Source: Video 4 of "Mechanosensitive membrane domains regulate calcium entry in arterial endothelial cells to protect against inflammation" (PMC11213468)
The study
The authors grow human aortic endothelial cells (HAECs) as confluent monolayers in flow chambers, expose them to defined shear stress, and study how laminar flow affects cell shape, membrane organisation, calcium signalling and inflammation.

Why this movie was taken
It is the low-flow recording of a low-flow versus high-flow comparison. Cells were seeded on Y-shaped slides, kept under unidirectional laminar flow for 48 h, then imaged live with flow in a low-flow region (about 5 dynes/cm2). No drug is listed for this recording. The cells express the calcium reporter GCaMP (green, brighter when intracellular free calcium rises). Single-panel widefield fluorescence view; the methods give one image every 3 s, and the recording covers 15 min. Scale bar 20 µm. No clock or flow-direction arrow is seen in the two frames checked, so the flow direction in the image is not known.

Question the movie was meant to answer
What calcium activity, if any, do the cells show under low flow, in which cells, and where within them?

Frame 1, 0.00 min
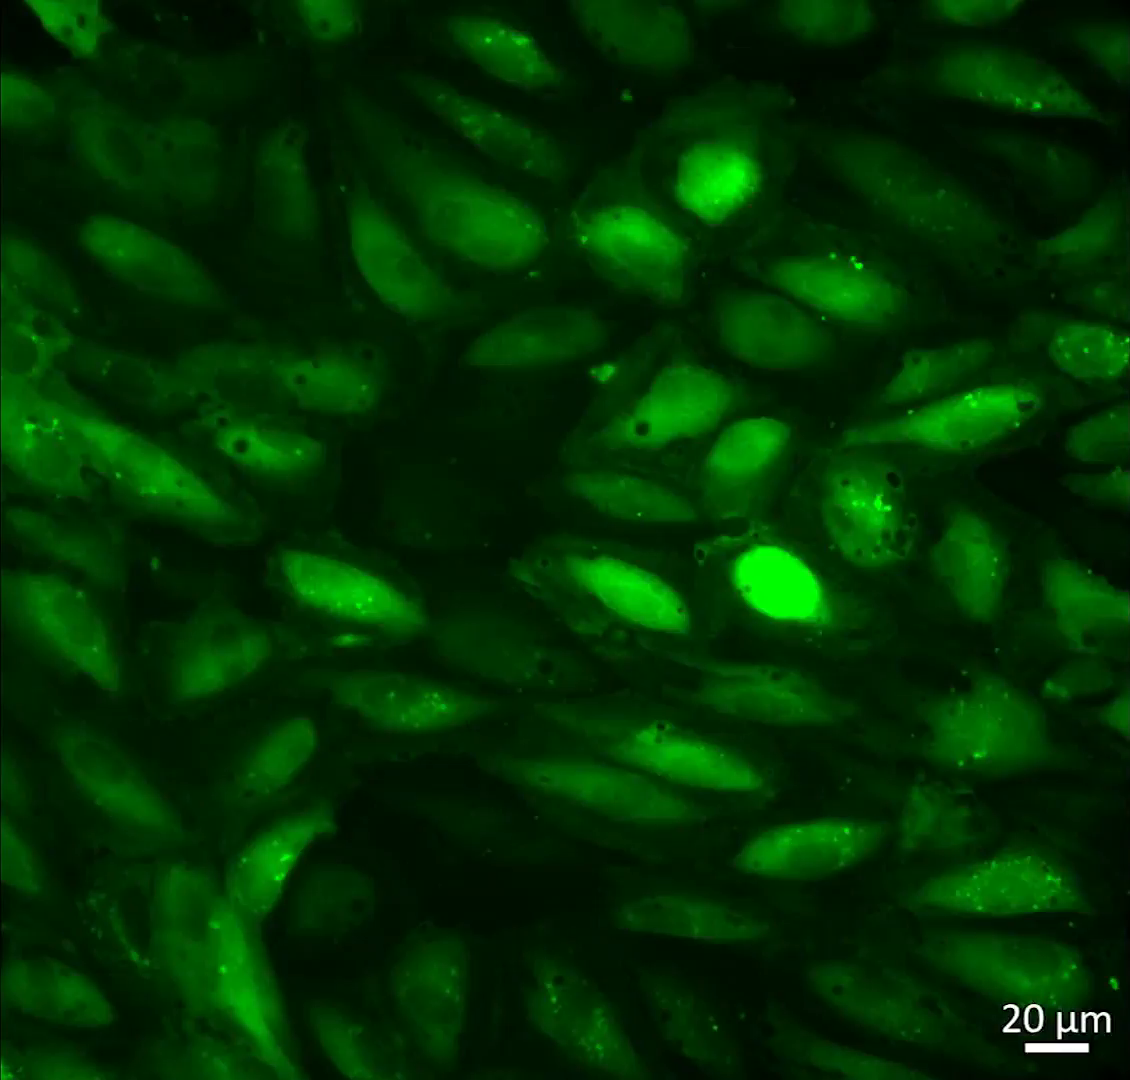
These human aortic endothelial cells form a confluent monolayer whose upper surface senses the drag of flowing medium. In endothelium generally, shear can open calcium-permeable channels such as Piezo1, TRPV4 and, through released ATP, P2X4. Calcium entering this way, or released from the ER through IP3 receptors, drives responses such as eNOS activation until pumps return it to the ER or out of the cell. GCaMP reports free calcium, so the recording can show whether about 5 dynes/cm2 evokes activity, and whether it stays local at one edge or pole or sweeps the whole cell.

After 48 h of flow, many cells are spindle-shaped and share a loose oblique axis, but others are rounded or point elsewhere, so alignment is incomplete. Most hold a moderate, diffuse GCaMP signal, strongest over the thick cell body and faint in the thin margins, where widefield collects less depth. The cell-to-cell differences probably reflect reporter expression as much as resting calcium. One compact, near-saturated cell could have high calcium, high expression or be stressed. Perinuclear puncta are probably reporter aggregates or lysosomes, and the dark round holes are probably vacuoles that exclude the reporter. A single frame cannot identify a calcium event; that needs brightness changing within the same cell.

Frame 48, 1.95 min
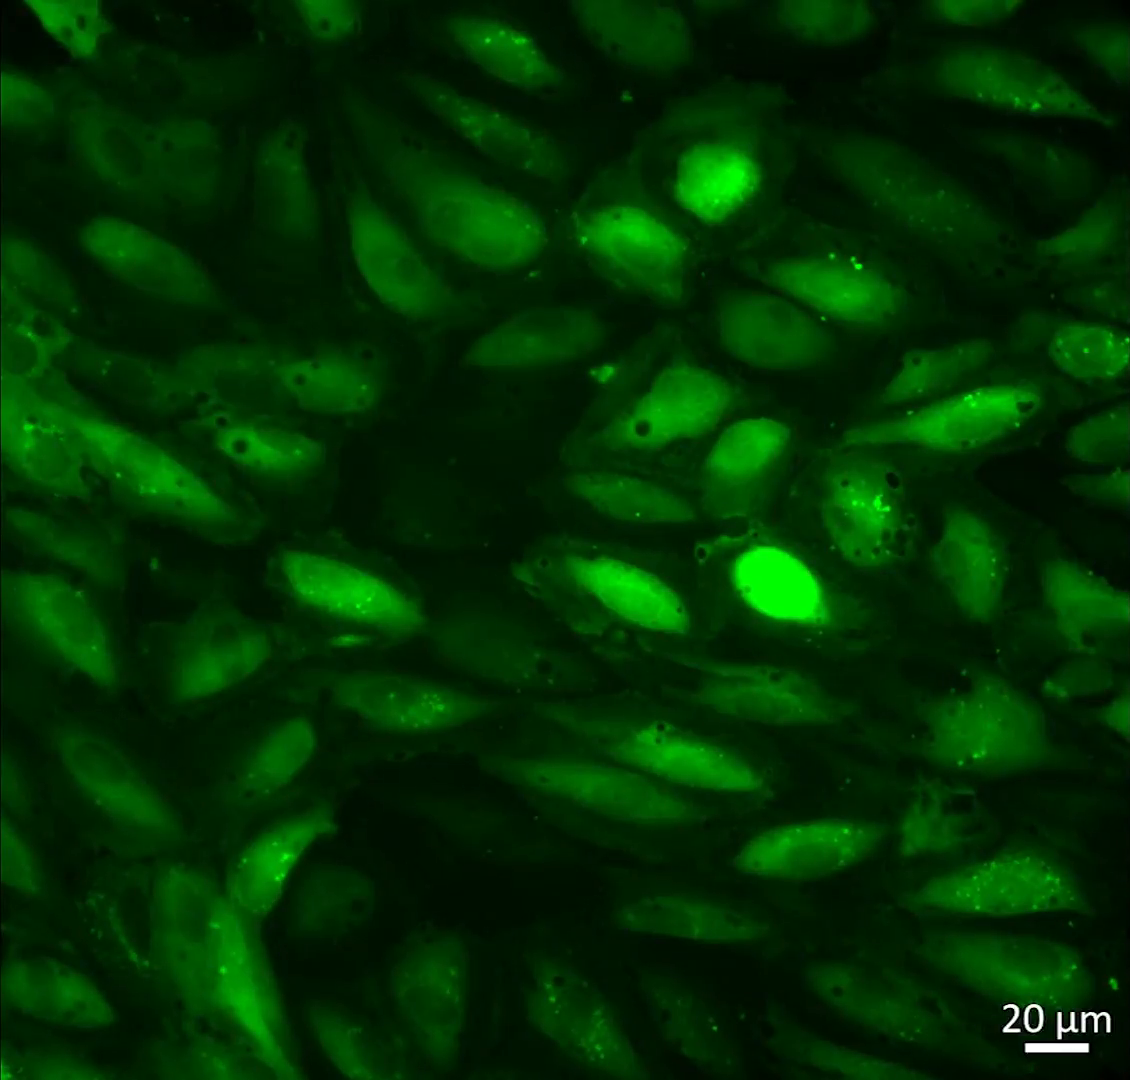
Most of the monolayer stays at a calcium steady state over these first two minutes, with channel entry and ER release probably balanced by SERCA and plasma-membrane pumps. One small exception appears at the end of the interval: a thin margin beside the tapered end of a puncta-bearing spindle cell brightens by about half over some 50 µm², while that cell's body and its neighbours hold level. This could be a faint local calcium rise, or a membrane fold adding depth; one image cannot decide. The recording shows a new image only about every 15 s, so briefer signals could escape notice.

The compact bright cell remains bright throughout, which argues against a brief calcium transient. High expression or sustained calcium loading both remain possible, and its saturated signal would hide further rises. Bright and dim cells keep their ranking, supporting reporter level as a major source of the differences.

Other changes are structural: some perinuclear puncta shift slightly, as trafficked vesicles would, and a small ragged cell begins gathering its thin, spread margins into a denser body.

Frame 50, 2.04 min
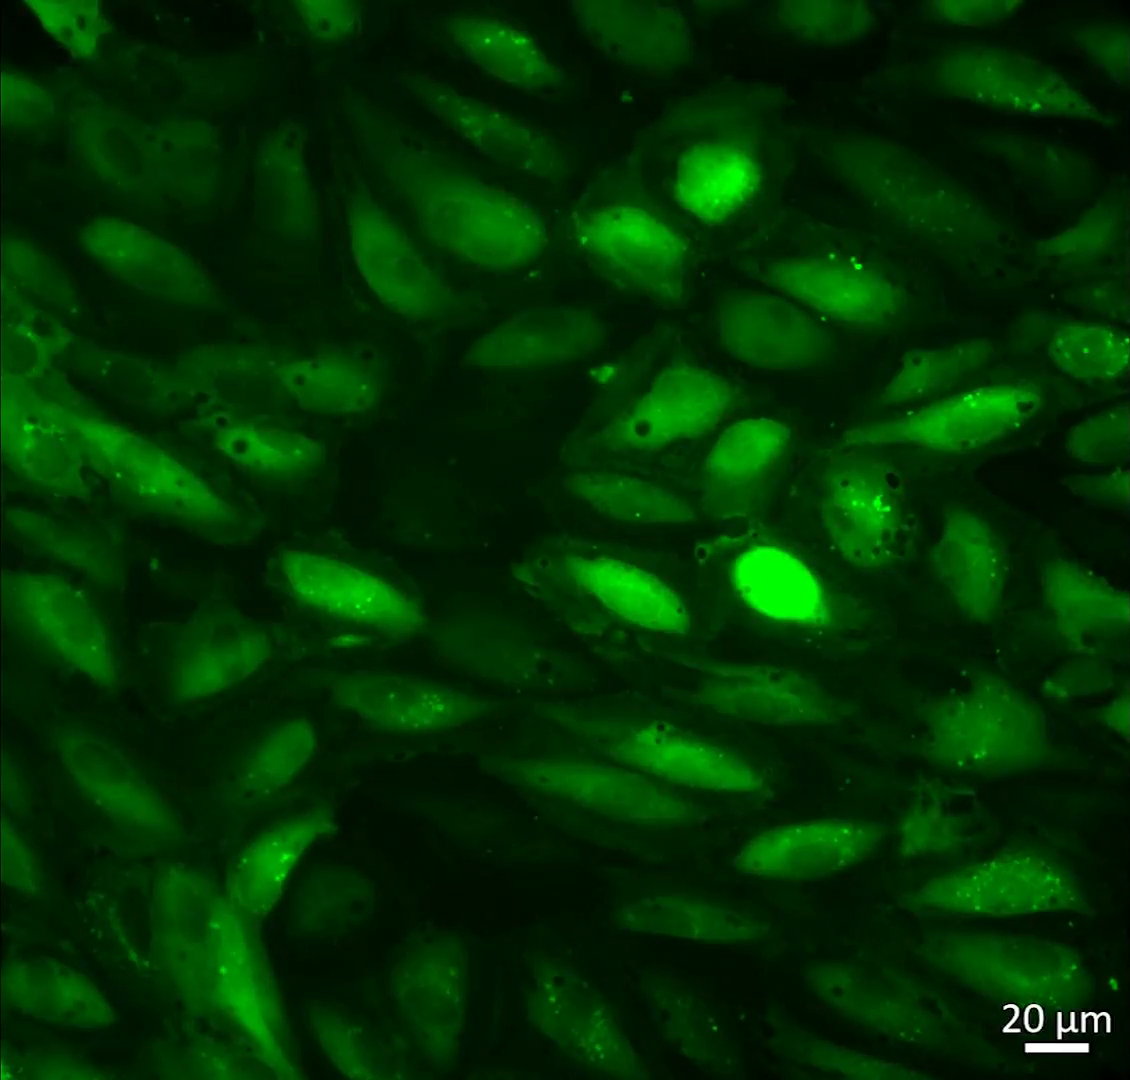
The small bright patch beside the tapered spindle cell has returned to its resting GCaMP level, and no cell body brightens. It rose and fell within three images taken about 15 s apart. That suits a brief local calcium signal confined to a thin margin, with buffers and pumps clearing a small volume, although a fold of membrane that rose and flattened could look the same. It did not spread into the cell or to its neighbours.

The puncta in the spindle cells hold their positions and brightness, fitting stable vesicles or reporter aggregates better than calcium puffs, which in other cells last only tens of milliseconds at half-height (PMC9996433). Puffs that brief would almost always fall between images here, and an interval this short adds little about how often cells signal at about 5 dynes/cm2.

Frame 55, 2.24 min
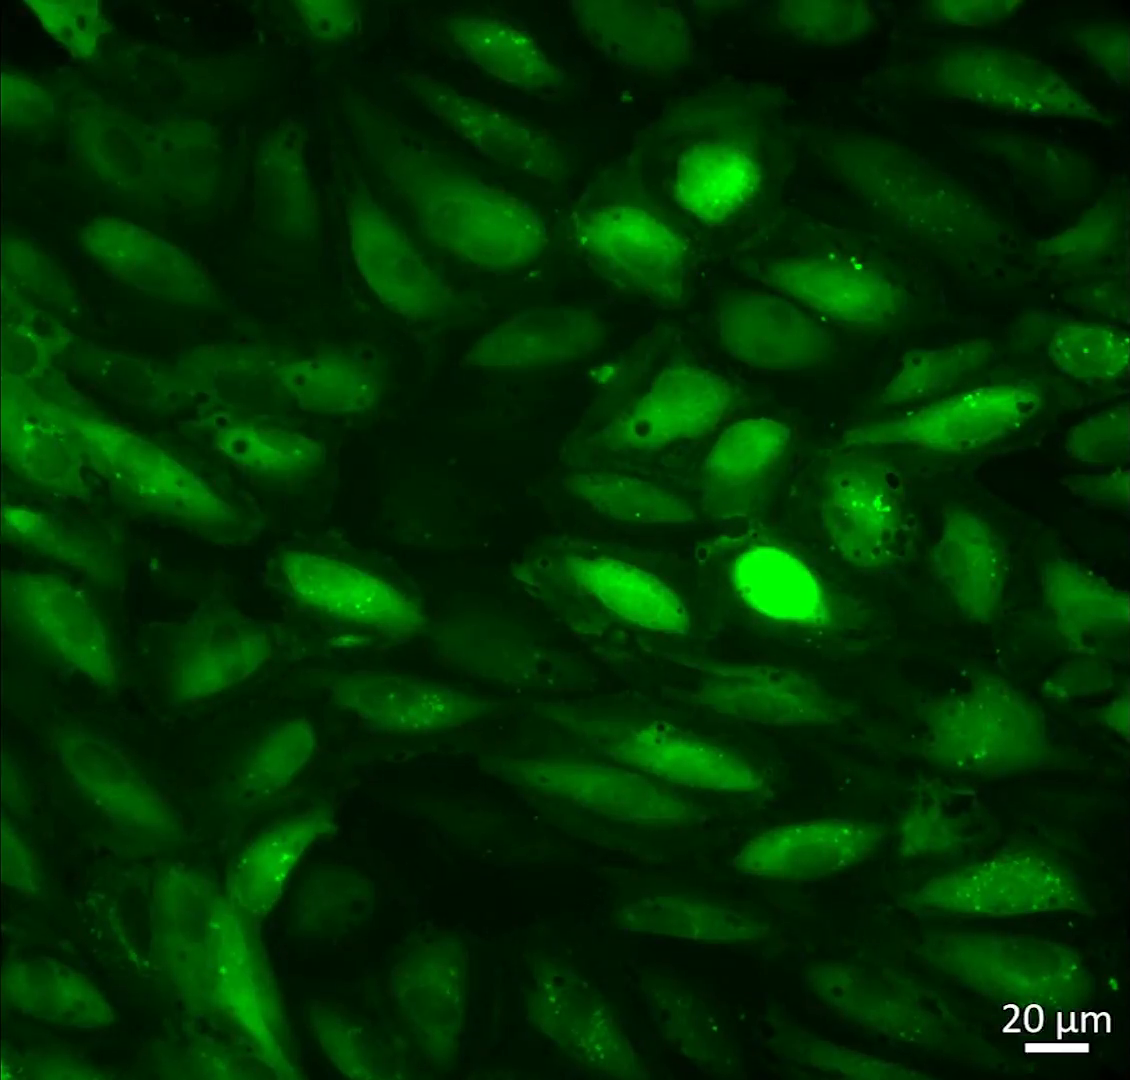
One endothelial cell has now raised its calcium at one end, the first strong signal in this recording. This dim, elongated cell at the edge of the field brightens about 2.6-fold at its outer pole between one image and the next, about 15 s. The signal grades down along the body, which rises by about a third nearby and hardly at all farther along, and the opposite end stays dim. The adjoining cells, some only micrometres away, do not brighten, so nothing has yet spread between cells.

So steep a gradient suggests a calcium source at or near that pole, with buffers and pumps restraining its spread. Membrane channels clustered there, local ER release through IP3 receptors, or both could supply it. It may also be the start of a wave caught before crossing the cell. Because flow direction is unknown, this pole cannot be called upstream or downstream.

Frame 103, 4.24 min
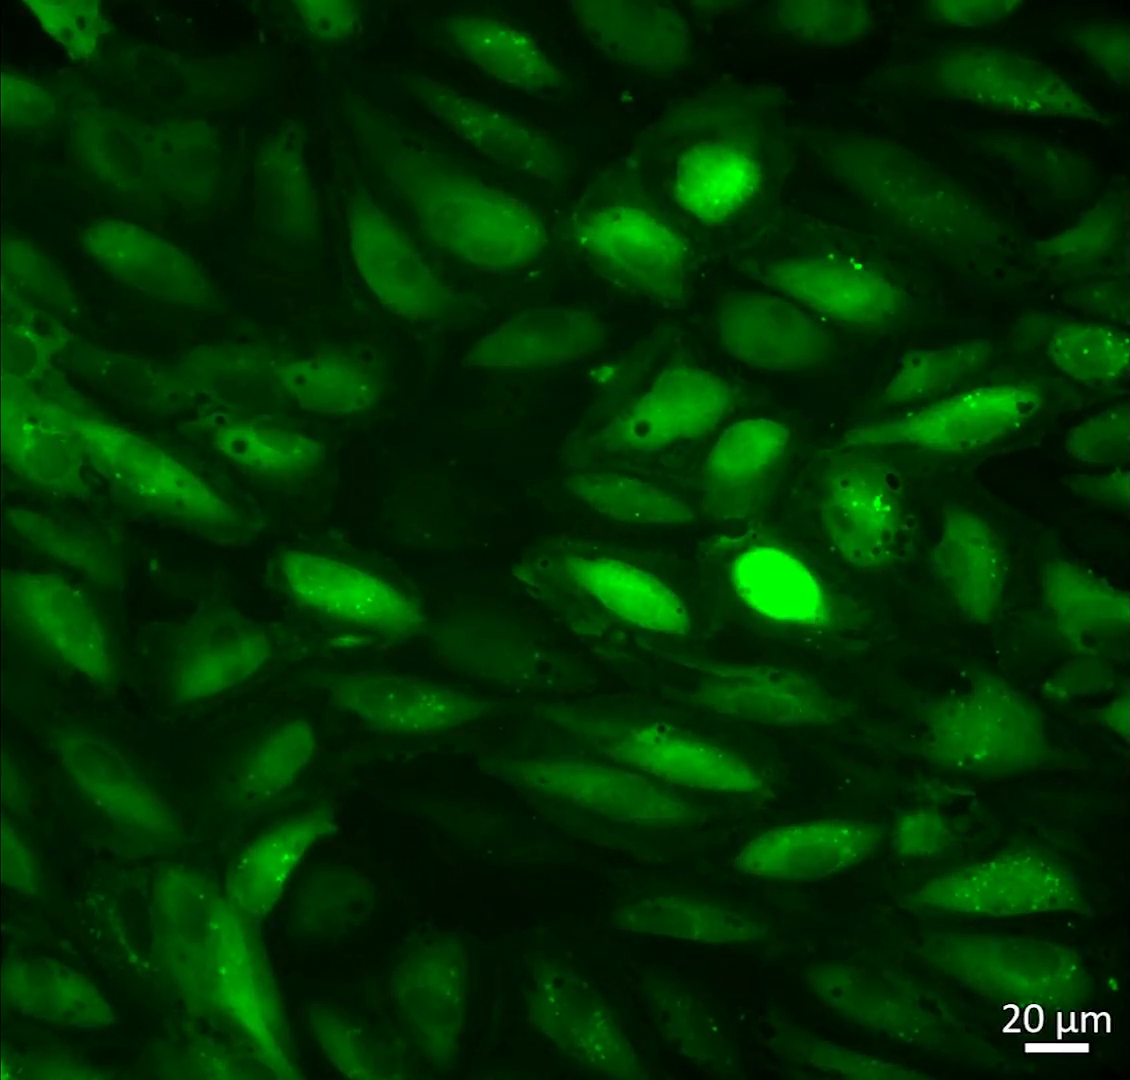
The endothelial cell at the edge of the field has completed a brief calcium transient: its bright outer pole is back at the resting level in the next image, about 15 s later, and stays there for the rest of this two-minute interval. This rise and fall without a change of outline confirms a calcium event rather than stable reporter accumulation. SERCA and plasma-membrane pumps probably cleared the calcium once the source closed. No whole-cell wave was seen, though a fast one could have crossed unseen between images. Neighbours stayed at baseline, so nothing indicates spread through gap junctions or released ATP. One strong, isolated transient suggests sparse signalling at this shear.

The small ragged cell on the far side of the monolayer keeps gathering into a denser body, then withdraws its last broad projection between 3.75 and 4.0 min and becomes compact and smooth. A faint fringe stays where its margin used to be, perhaps retraction fibres. Actomyosin contraction could drive this, or recoil as attachments are lost; its body brightens as the reporter is gathered in, so that cannot be read as a calcium rise.

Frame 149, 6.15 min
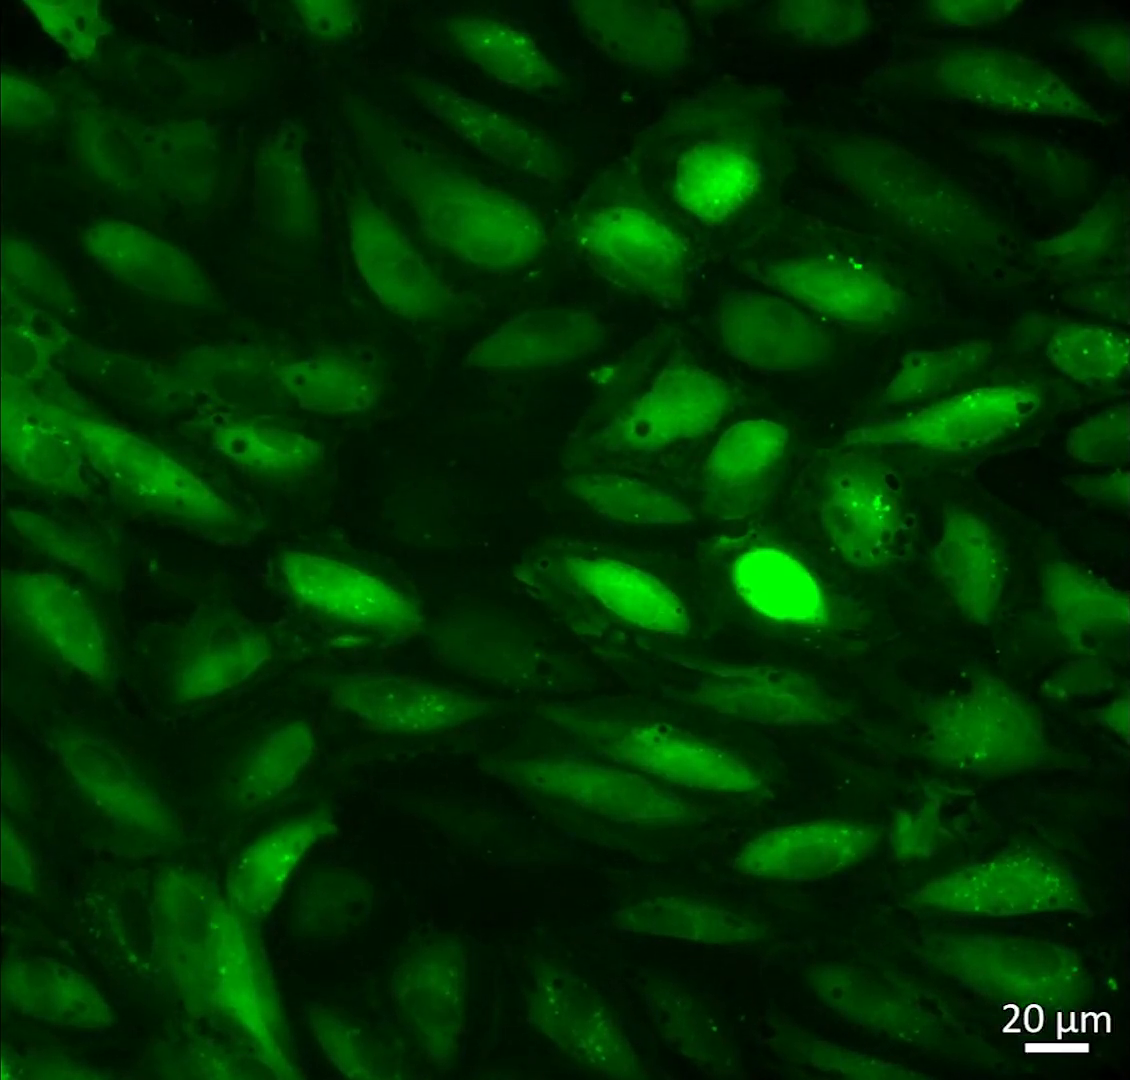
The monolayer is back at its calcium steady state, and the edge cell does not visibly fire again. Its neighbours also hold their resting GCaMP levels, with no polar rise, sweep across a cell or spread between cells. At about 5 dynes/cm2 this still fits sparse, isolated signalling, although a transient shorter than the roughly 15 s between images could be missed.

The small ragged cell has reversed its compaction. It stays compact for roughly the first half-minute, becomes pointed by about 5 min, and by about 6 min has two lobes, one stretched out to the faint fringe that had stayed behind. Withdrawal followed by re-extension along the same path makes permanent loss of attachment less likely. Probably actomyosin contraction relaxed and actin-driven protrusion rebuilt the arm, though a loosely held cell or remnant moving in the flow could look the same. The reporter spreads with the changing shape, so no calcium trigger can be inferred.

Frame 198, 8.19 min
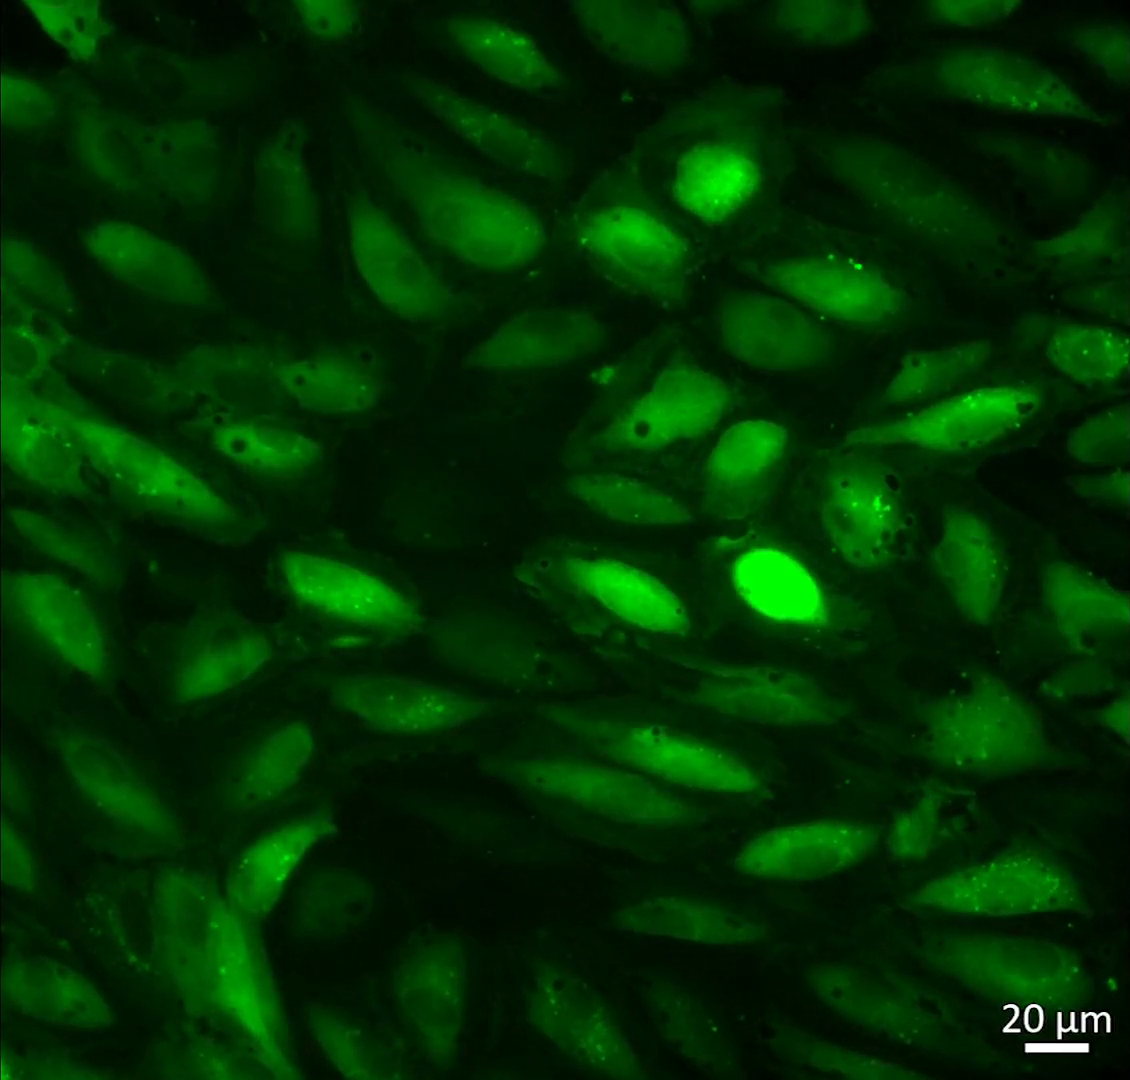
A faint local signal breaks the quiet of the monolayer. A thin endothelial process lying between larger cells at the edge of the field starts to brighten at about 7.0 min, peaks near 7.25 min at well over half above its resting level, and has largely faded by 7.75 min. The larger cells on either side hold their levels. A rise and fall over about 45 s within one slender process suits calcium held locally by buffers and pumps, but ruffling could also add depth there, so it remains a candidate. One spindle cell also brightens slightly at a tapered tip around 7.0 min as that tip changes shape, which reporter redistribution could explain. The edge cell that fired earlier stays dim and the saturated cell stays bright, so signalling still looks sparse at this shear.

The small ragged cell shortens its arm at about 6.5 min, then extends it again by 7.0 min and keeps it, broader, to the end of the interval. Repeated protrusion and actomyosin retraction fit this, though a loosely attached remnant moving in the flow remains possible. Its neighbours show no calcium response to it.

